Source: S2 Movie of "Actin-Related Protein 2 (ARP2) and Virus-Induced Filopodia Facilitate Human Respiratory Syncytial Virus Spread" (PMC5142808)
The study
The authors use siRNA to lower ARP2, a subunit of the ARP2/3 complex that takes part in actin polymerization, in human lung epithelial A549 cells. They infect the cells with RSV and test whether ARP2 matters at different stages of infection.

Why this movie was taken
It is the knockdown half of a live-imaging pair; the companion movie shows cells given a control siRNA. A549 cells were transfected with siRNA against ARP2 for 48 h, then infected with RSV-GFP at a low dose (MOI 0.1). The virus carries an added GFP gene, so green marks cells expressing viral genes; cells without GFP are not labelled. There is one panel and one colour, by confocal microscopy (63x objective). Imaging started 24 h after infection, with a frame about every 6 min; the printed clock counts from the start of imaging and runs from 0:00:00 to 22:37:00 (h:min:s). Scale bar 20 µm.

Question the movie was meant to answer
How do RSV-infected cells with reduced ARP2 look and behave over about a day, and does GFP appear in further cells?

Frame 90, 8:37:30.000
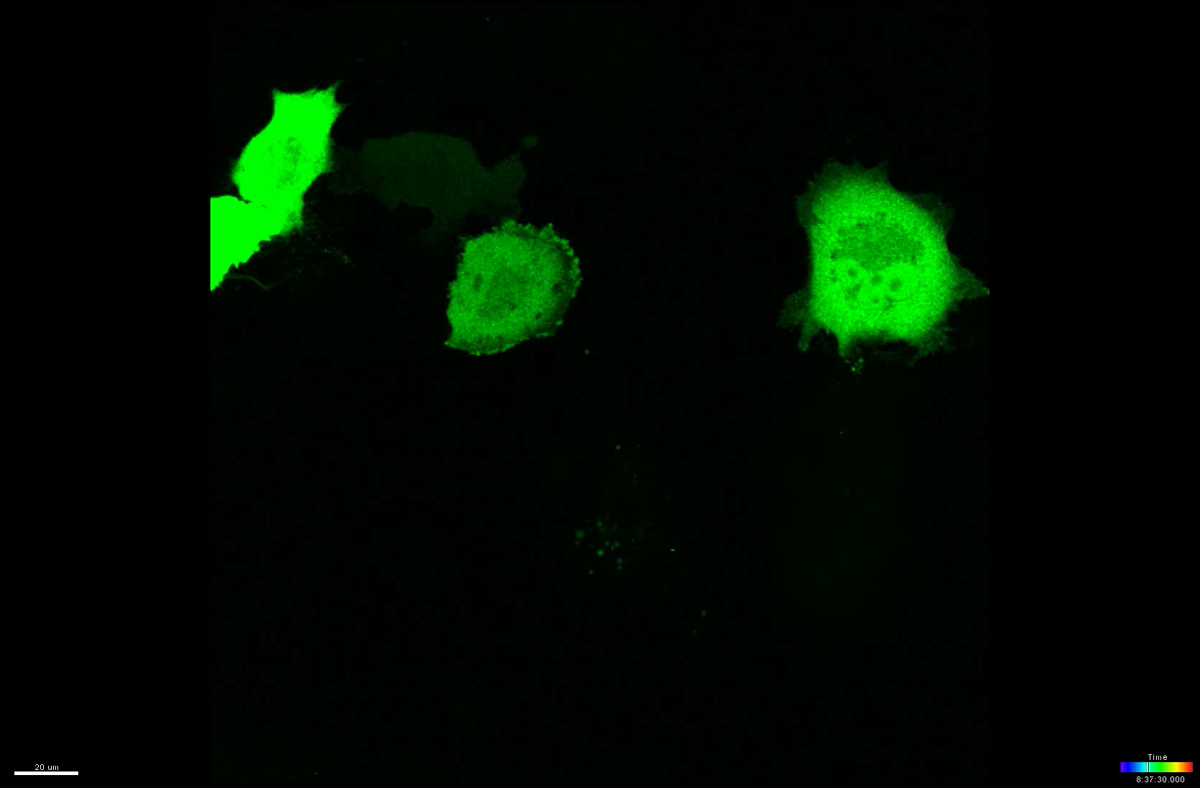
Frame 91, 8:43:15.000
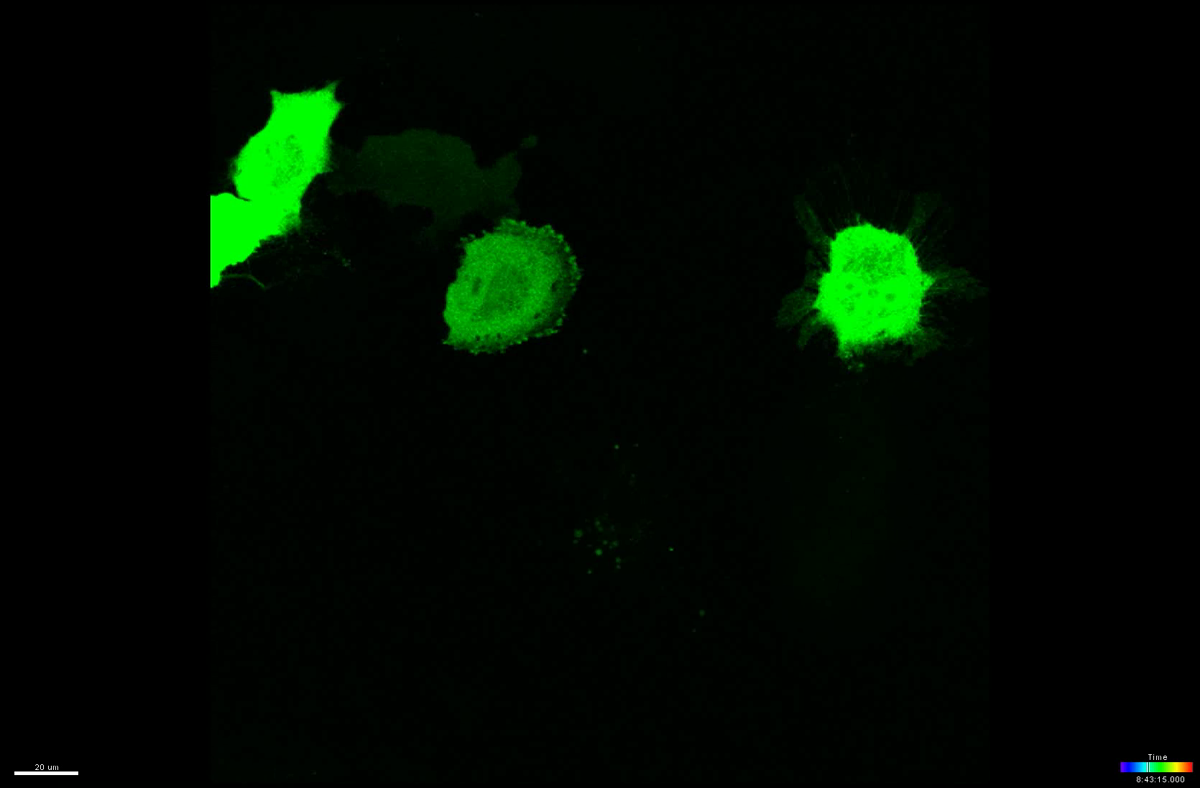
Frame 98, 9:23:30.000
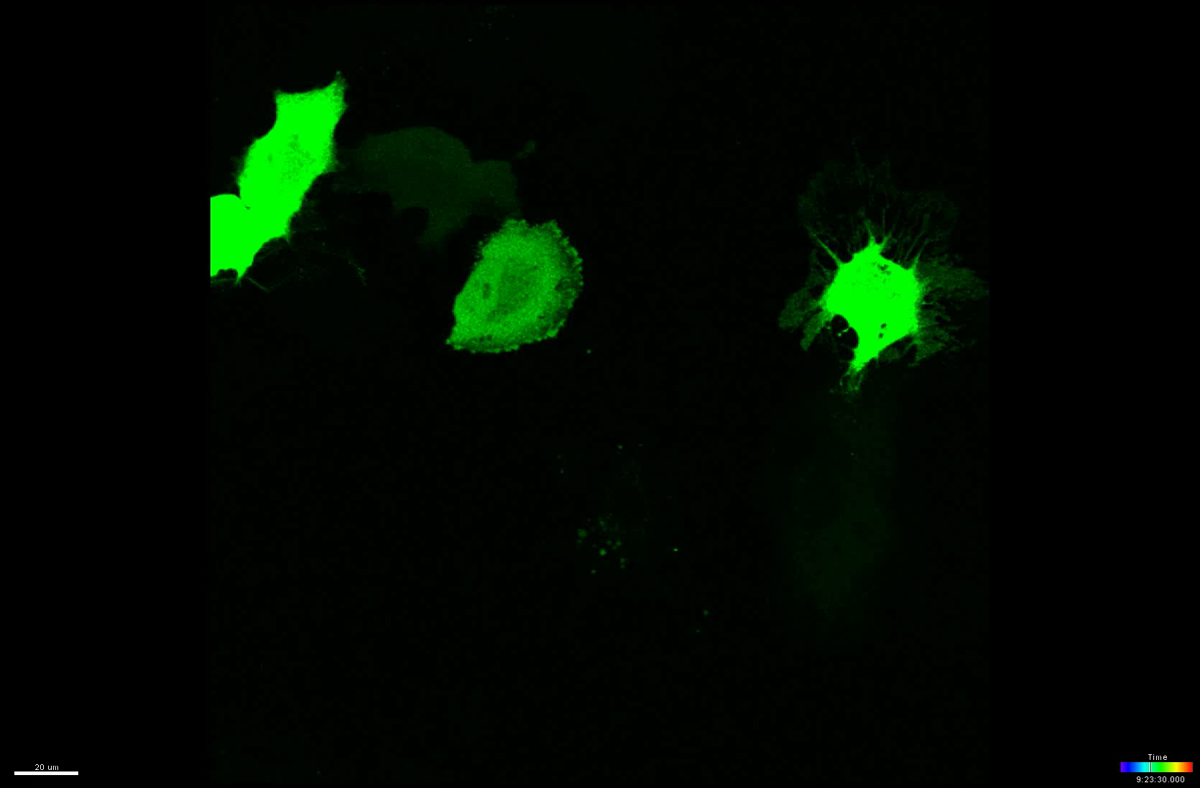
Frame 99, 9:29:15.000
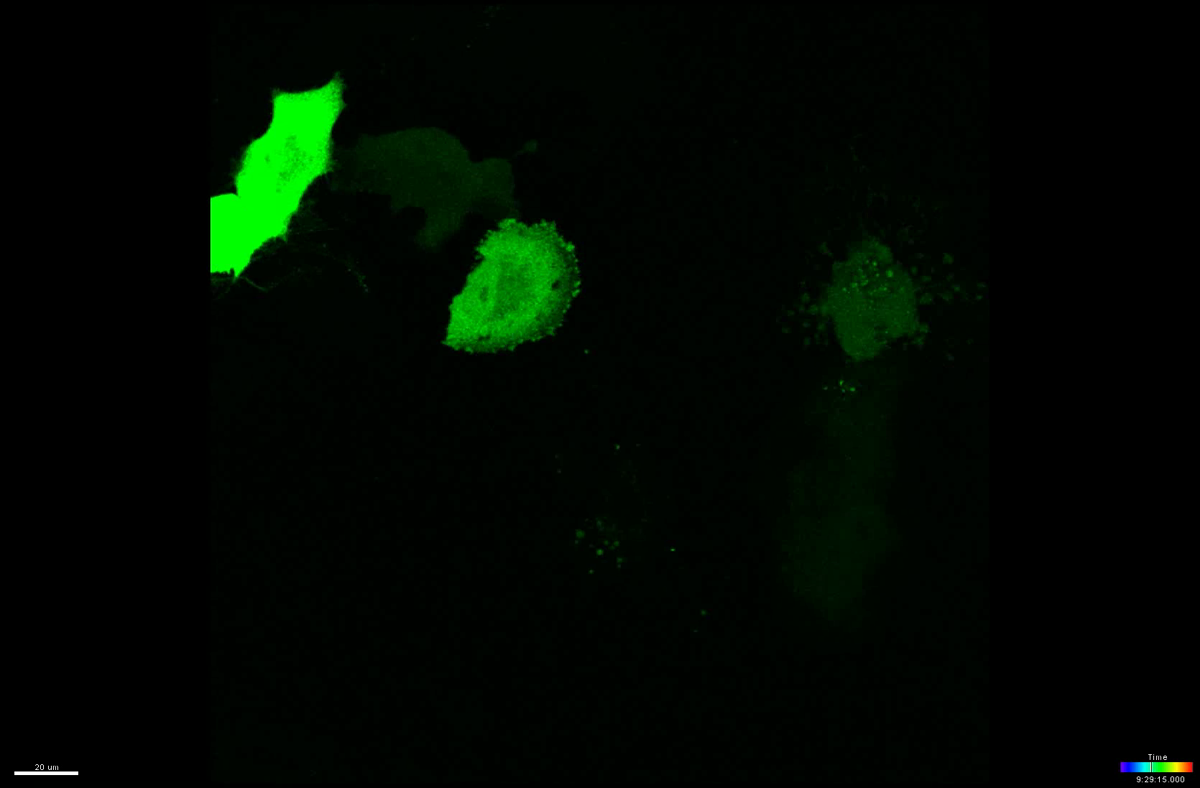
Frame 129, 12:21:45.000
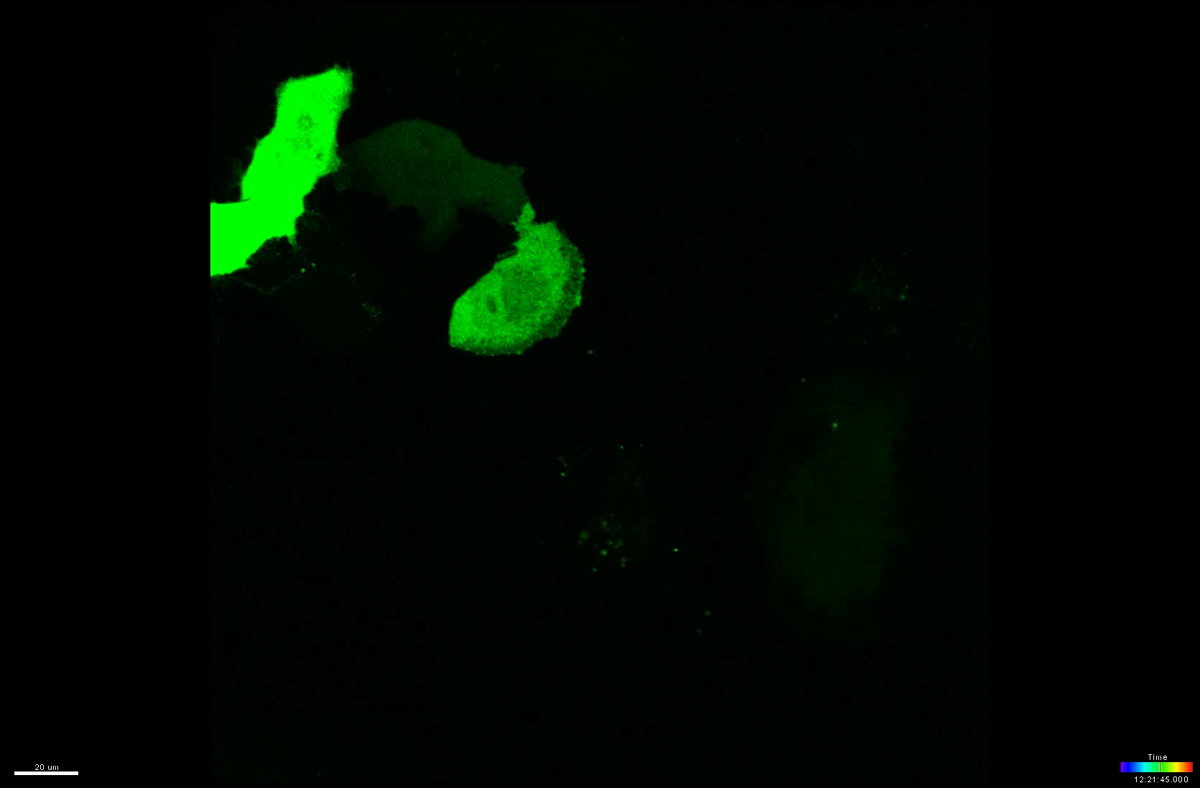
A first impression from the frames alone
Infected cells collapse onto anchored fibres within one interval, survive for 45 minutes to 2 hours, then empty of GFP. Seen: two cells abruptly lose much of their spread area while keeping their GFP and fibres to the old margin. The first partly re-spreads. Both then lose nearly all soluble GFP within one to three intervals while other cells stay bright. The elongated cell contracts over more than an hour before emptying. Inference: a sudden contractile surge (calcium, RhoA, or early sublethal membrane damage) may commit a cell to lytic death, and the gap is a measurable window between trigger and rupture. The survival and re-spreading suggest the collapse is not itself the rupture. A control-siRNA cell reportedly does something similar, so ARP2 loss is not required. Phototoxicity is not excluded.

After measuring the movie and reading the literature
Infected cells shrink, linger, then burst
In 12 shrinking episodes seen in RSV-infected lung cells, 10 were followed, usually about 40 minutes to 2 hours later, by loss of the cell's green protein, which looks like an ordinary programmed cell death and does not need ARP2 knockdown.

No movie here tests mechanism: there is no death dye, caspase, calcium or RhoA readout, and the mock movies lack GFP. What can be claimed is an order of visible steps.

Of 12 contractions of GFP-positive cells that I followed, 10 ended in loss of GFP. The cells were picked because they contracted, so this is not a rate. In S2 the right-hand cell loses 44% of its area between frames 90 and 91 and 63% by frame 93, leaves fibres at its former edge, partly spreads again, and empties 40-52 minutes later. The large dim cell follows the same order over about two hours, but its contraction takes about half an hour rather than one interval, and its signal falls slowly before the final drop. The elongated cell shrinks slowly and dims, and may be a different course. Saturation prevents an exact measure of retained GFP in the right cell; in the dim cell most is retained for the first 40 minutes. Neighbours and background stay flat.

Control-siRNA S1 gives 6 of 7 complete sequences, typically one to two hours long, with early blebs or fragments in five. ARP2 loss is therefore not required. In S6, one lobe loses GFP while actin fibres remain, which fits leakage.

Two contractions speak against prompt commitment: in S5 a cell re-extends and keeps GFP about four hours to the end, and one S1 cell at the field edge is still bright when last checked. A GFP-negative S6 cell also contracts and persists. Abrupt rounding is not specific to infection, as a mock S3 cell rounds in one interval and divides; persistent nucleolus-like spots and absent daughters argue against division in S2. No mock cell dies in two fields, but with so few cells, and without GFP, light damage remains open.

By inference, the simplest account is programmed death with contraction first and rupture later. The nearest paper I opened, PMC8087448, shows in fibroblasts that apoptotic contraction is rapid and ROCK1-driven and that contents leak later. A review I opened calls apoptosis the most prevalent death in RSV infection and also covers necroptosis. Weak blebbing in S2 and the re-extension fit this less well. The source passages I read and Figs 7, 8 and 9 address filopodia and motility, not this sequence. What remains new is the timing in single RSV-infected cells, a modest addition to a familiar process.

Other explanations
1) Necroptosis, pyroptosis or early small pores, about 0.13. For: RSV necroptosis of airway epithelium is in print (review opened); dim and elongated S2 cells lose signal before rupture; little blebbing in S2. Against: S1 blebs and fragments; no marker either way.
2) Phototoxic or imaging-stress death as main cause, about 0.1, and possibly a contributor. For: about 23 h of 488 nm scanning. Against: the dim S2 cell dies while the brightest corner cells survive to frame 236, and no mock cell dies in two fields. That control is weak: few cells, no GFP, red imaging. The needed control, uninfected GFP cells or low light, does not exist here.
3) Mitotic rounding then death, about 0.04 for S2. For: mock S3 rounds just as abruptly at frames 82-83 and divides by 90-93. Against: nucleolus-like spots persist at frame 91 (right cell) and to about 203 (dim cell), with no daughters. The S5 rounding could be a failed division.
4) Focus, drift or bleaching, under 0.03: neighbours flat.
5) Fusion into or engulfment by a neighbour, under 0.03 for S2, where both cells are isolated; some S1 cells lie against neighbours, so this is less excluded there.

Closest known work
PMC8087448 (opened by passages), nearest: time-lapse of fibroblasts in induced apoptosis shows rapid forceful contraction and blebbing needing caspase-cleaved ROCK1, membranes stay intact early, and contents leak later by secondary necrosis. Same order of steps; differs in cell type, no virus, and leakage by bulk LDH at 8 and 24 h. PMC12698537 (opened by passages): review; apoptosis is the most prevalent death in RSV infection, induced or inhibited in A549 cells in different reports, and necroptosis occurs in airway epithelium; the passages read give no per-cell timing. PMC5142808 (source, opened): does not describe it. Abstract or opening only, not opened: PMC9194532 (RSV necroptosis, HMGB1), PMC9437591 (RSV necroptosis, A549), PMC12697764 and PMC12401683 (secondary necrosis), PMC5425256 (vaccinia contraction through RhoC-ROCK; blebbing and contraction common in viral cytopathic effect), PMC10329692 (recovery from blebbing). Left as new: only the per-cell interval from contraction to GFP loss in RSV-infected A549 cells and the partial re-extension; my search was limited.

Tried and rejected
Automatic search for abrupt area loss also flags zoom steps, an S3 intensity flicker and migration, so it only pointed to frames. Each large S1 hit up to frame 210 that I had not inspected was then viewed, adding four S1 contractions, one of them unresolved. A further S1 cell emptied near frames 92-94 but its onset was not watched, so it is not counted. The first background patch for the dim cell contained signal and was replaced. Comparing death rates between siARP2 and siControl was rejected: one field each, few cells. Mitosis, focus, drift and bleaching do not fit the S2 events.

